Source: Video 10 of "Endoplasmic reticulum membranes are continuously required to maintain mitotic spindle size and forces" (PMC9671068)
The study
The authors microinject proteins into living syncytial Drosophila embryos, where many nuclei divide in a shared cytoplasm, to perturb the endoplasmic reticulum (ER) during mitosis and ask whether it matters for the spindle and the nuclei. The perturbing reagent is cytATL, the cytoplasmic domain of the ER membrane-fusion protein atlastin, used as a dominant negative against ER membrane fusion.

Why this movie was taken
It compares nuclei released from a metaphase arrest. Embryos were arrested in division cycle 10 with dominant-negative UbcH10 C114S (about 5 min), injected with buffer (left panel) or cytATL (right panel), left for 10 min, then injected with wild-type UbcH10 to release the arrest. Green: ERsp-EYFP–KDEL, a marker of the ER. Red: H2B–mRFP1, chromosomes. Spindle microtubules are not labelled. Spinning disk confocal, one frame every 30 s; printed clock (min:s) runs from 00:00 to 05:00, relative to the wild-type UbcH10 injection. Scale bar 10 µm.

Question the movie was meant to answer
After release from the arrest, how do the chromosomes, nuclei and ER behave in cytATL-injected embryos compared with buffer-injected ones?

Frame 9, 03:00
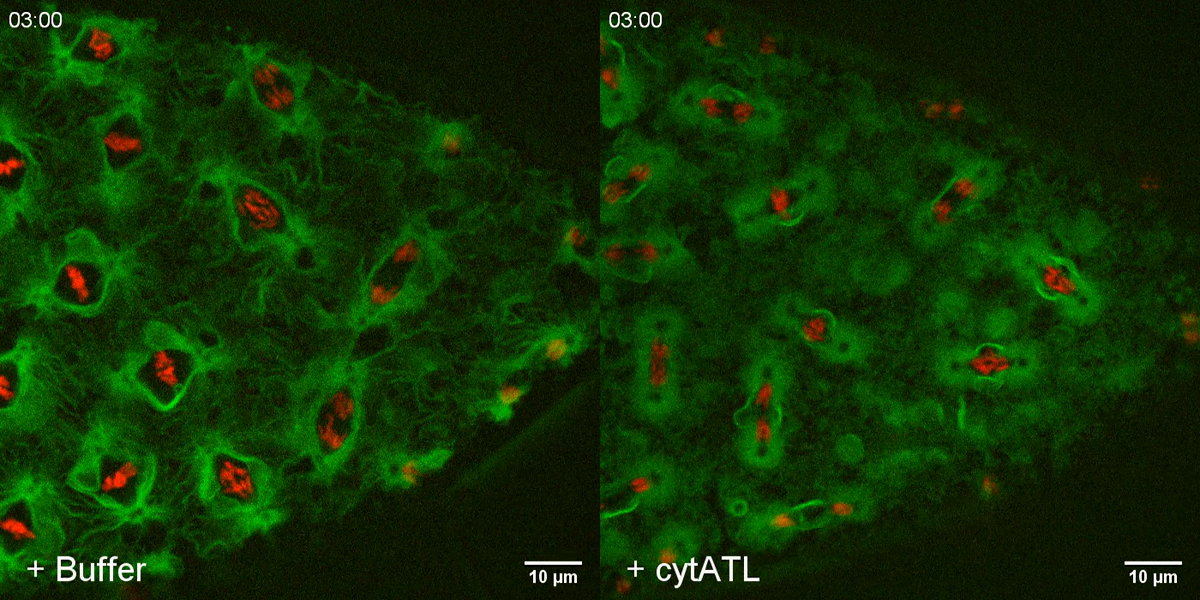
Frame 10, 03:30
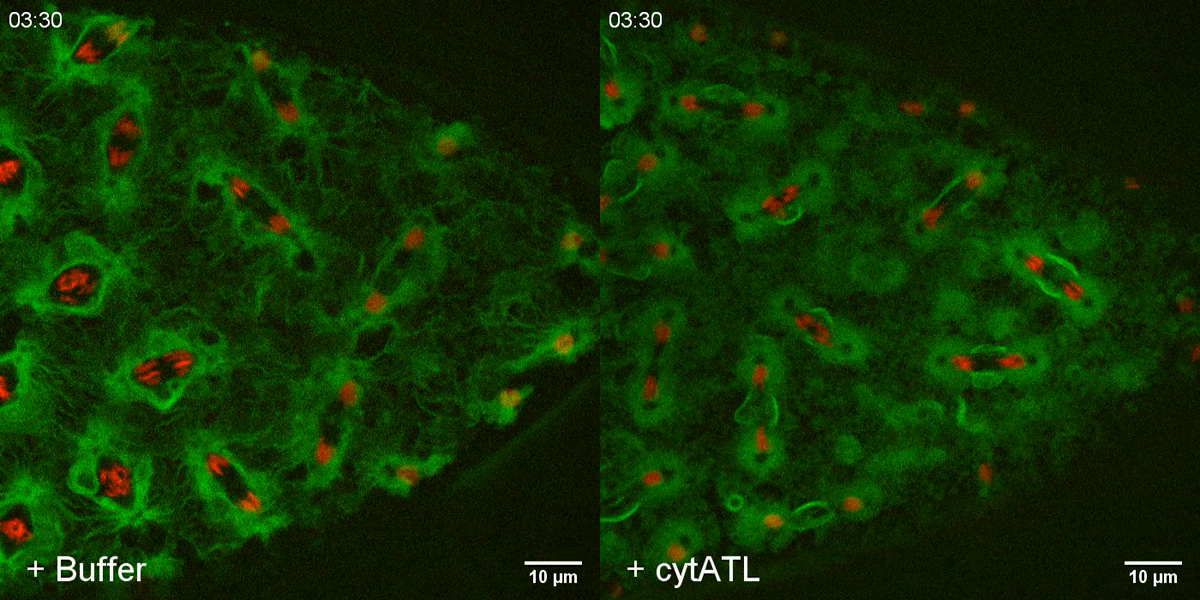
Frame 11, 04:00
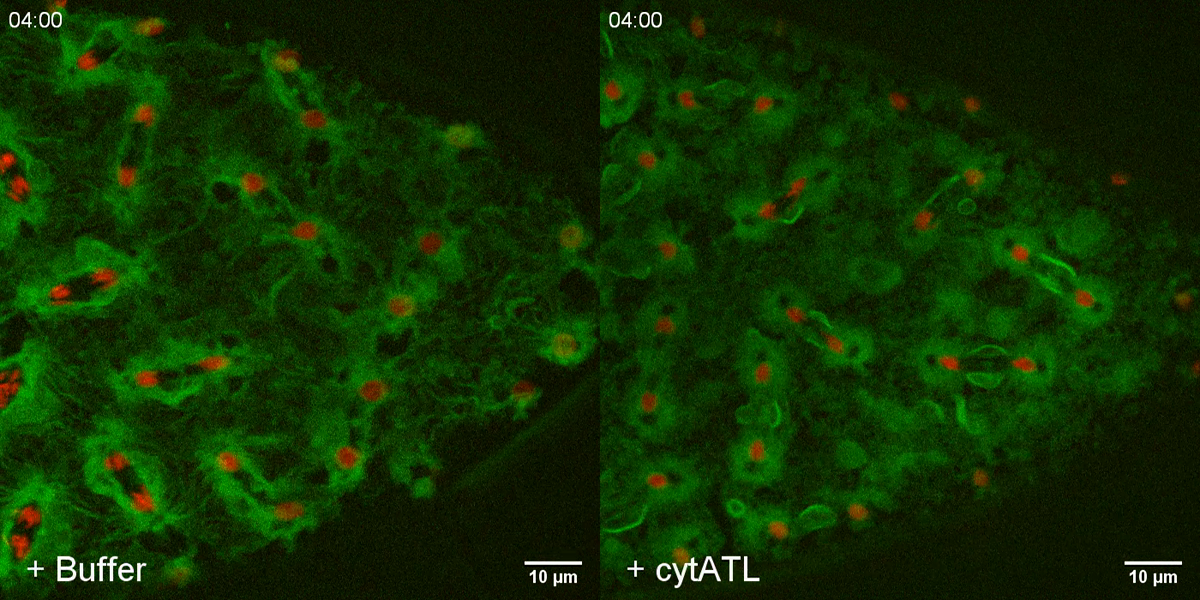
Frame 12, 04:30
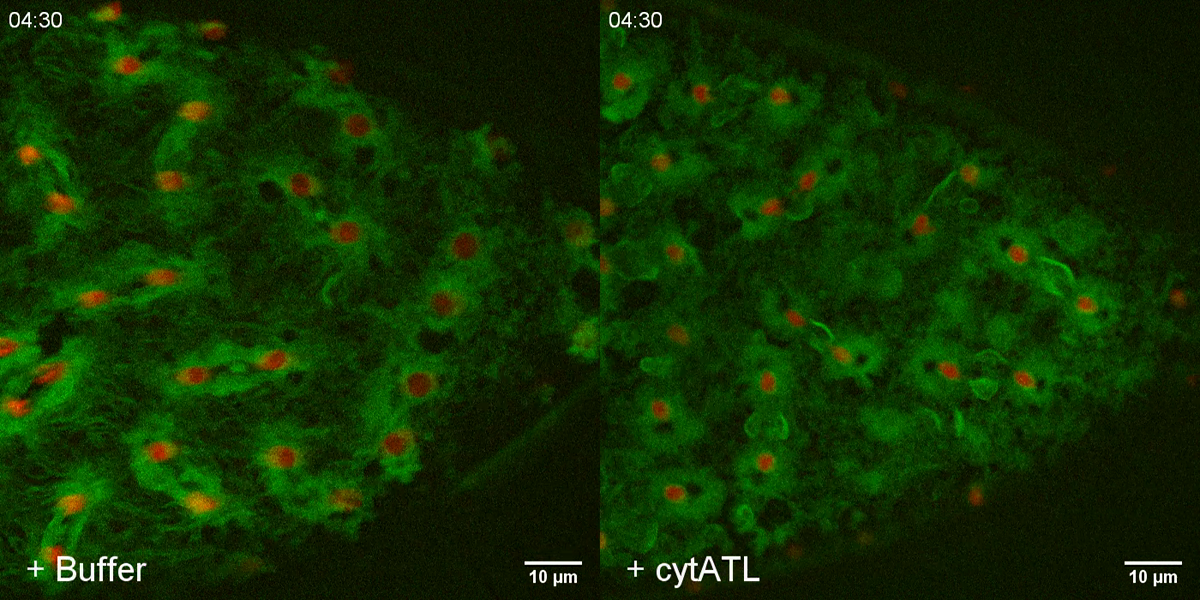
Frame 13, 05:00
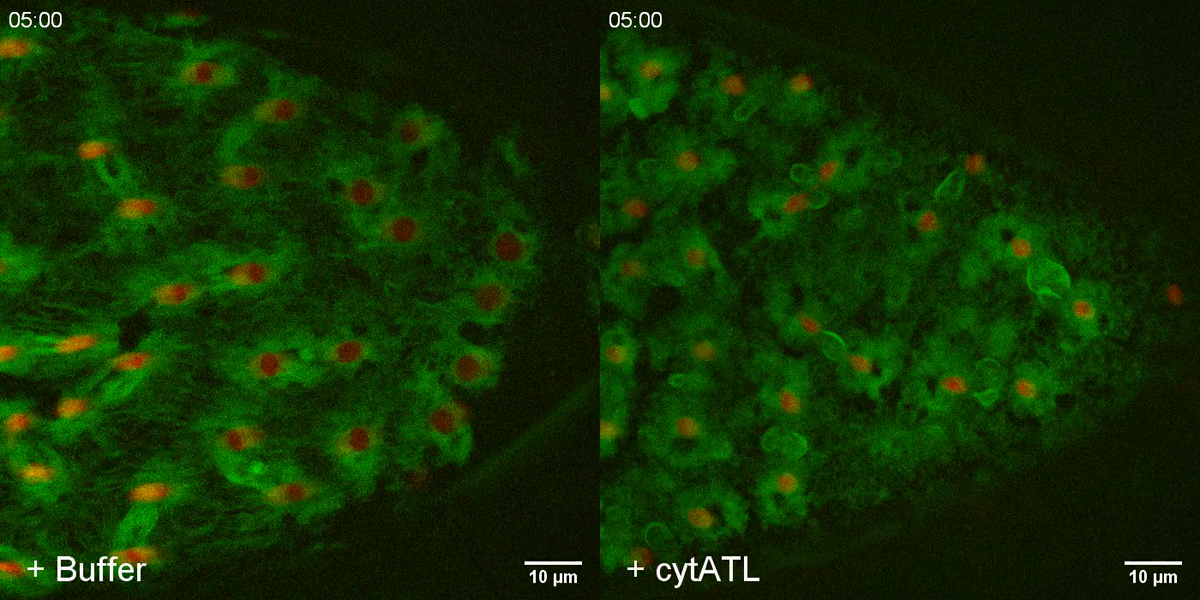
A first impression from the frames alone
The old spindle envelope is left between sisters as chromatin-free ER profiles. Seen: rims that enclosed metaphase plates stay around the midzone while chromosomes move to or beyond their ends. They become arcs and then rounded profiles without H2B, one about 7 µm wide. Buffer sleeves still reach both masses. Inference: without fusion the old envelope may be uncoupled from the polar ER and not handed to daughters, so membrane could be trapped away from chromatin. Some midzone ER is normal at telophase (PMC4331435); the large hollow shape is what stands out. A single optical section cannot show whether the profiles are closed.

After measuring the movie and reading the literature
Spindle's membrane rim stays between daughter nuclei
In one fly embryo given a blocker of ER membrane fusion, the bright membrane rim around the middle of the dividing spindle stayed short and in place in 6 of 9 measured divisions while the chromosome sets moved past it, and in 3 of 9 it ended as a large rounded DNA-free shape; whether that membrane is really cut off from the daughters was not tested.

The main tests of the interpretation could not be run: there is no photoconversion, no bleaching of the profile, no nuclear-envelope marker, no inactive-mutant release and no second released embryo. The one available check on detachment, a dark gap between profile and daughter ER, did not find one.

In normal divisions the ER wrapping lengthens with the spindle, closes round both daughters and leaves a narrow beaded bridge (published). In the released cytATL embryo it behaves differently. In 6 of 9 measured spindles the rim beside the plate stays about 4-8 um long while the chromatin extent grows to 12 um or more. In the other three the rim is lost or stretches. All nine show some DNA-free arc, loop or pouch by eye, but only three are large, rounded and on the axis.

Against buffer, the difference is confinement along the axis: midzone-to-flank ratio 2.68 against 1.60 (p=0.002), and 1.23 in untreated telophase. Scored per pair in the last frame, 8 of 9 cytATL and 3 of 10 buffer pairs are confined (p=0.020); by ratio alone it is 8 of 9 against 4 of 10 (p=0.057); random strips score about 12%. Brightness, width and off-axis position do not differ. Each condition is one embryo, pairs were picked by hand and the metric was chosen after others failed, so p values are descriptive.

Two details need correcting. The late profile is not hollow but filled, nearly as bright as its rim. And buffer is not clean: one pair has a 5.6 um loop, two have midbody spots.

Origin from the metaphase rim is supported in 6 of 9. Rims and pouches already exist during arrest in two other cytATL movies, and the paper measures a smaller ER enclosure and spindle, so the material is probably slack equatorial envelope. Buffer embryos also form flaps in long arrests, so geometry alone may suffice. Daughters still receive ER from the polar clouds, and the authors draw the metaphase envelope as joined to them.

Fig 5H prints the arcs without comment. The nearest paper opened, PMC4331435, describes normal midzone ER; what remains new is the metaphase rim staying short and rounding up after a fusion block. The Methods give 15-slice stacks over 10 min, so the authors' raw stacks might already show whether the profiles are closed and whether they resolve. Bleaching the profile, with R192Q as control, would test uncoupling.

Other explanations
(a) Slack-membrane geometry alone (about 25%): the arrest and spindle shrinkage leave excess envelope that folds and is squeezed at the midzone, with no uncoupling. For: buffer embryos also grow lateral flaps in a long arrest, and pouches precede anaphase. Against: 7 of 10 buffer pairs still end as continuous sleeves or bands.
(b) Exaggerated or delayed normal midbody ER (about 13%): fly embryos normally collect ER there, 3 of 10 buffer pairs score as confined, and the movie ends at 05:00 although the Methods state 10 min acquisitions, so later resolution is unknown. Against: the normal structure is a narrow beaded bridge.
(c) Sectioning, focus or stage difference (about 7%): buffer is less synchronous and shifts in frames 12-13. Against: traced through successive frames in 6 of 9. The Methods say 15 slices 0.4-0.5 um apart, but the passages read do not say whether this movie shows one slice or a projection.
(d) Nuclear envelope newly built without chromatin: unlabelled and unlikely, since the rim pre-exists.

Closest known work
Nearest: PMC4331435 (opened): in normal fly embryos ER gathers at the midzone/midbody in telophase and cyclin A or B knockdown mislocalises or removes it. Same place and stage. Left as new: the metaphase rim itself staying short and rounding up at the midzone after a fusion block (6 of 9 traced). PMC9671068 (opened, source): same movie; prints the image without describing it. PMC10690056 (opened): Rab1 loss in the same embryo; ER fails to separate into two populations and divisions fail, with mini-spindles; here chromosomes do separate. PMC8491657 (opened): neuroblasts seal the retained envelope at the central spindle and use a membrane reservoir to grow nuclei; no stranded midpiece in the passages read. Abstract only: PMC5004606 (lamin on the spindle envelope in fly male meiosis), PMC5587084 (atlastin and nuclear-membrane targeting). Central compartments in fungal semi-open mitosis are a lead from memory, not tested.

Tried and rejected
Peak ridge height, midzone/pole brightness and pole brightness did not separate the panels; nor did ridge width or off-axis position: the difference is axial confinement, not brightness or width. 'Hollow' rejected for frame 13. 'Absent in buffer' rejected: 3 of 10 pairs score in their last frame. A visible gap between profile and daughter ER was looked for and not found. Chance alignment of stray rings rejected as the main cause: about 12% of random strips score, against 8 of 9 pairs. Bleaching, saturation and repeated frames excluded.

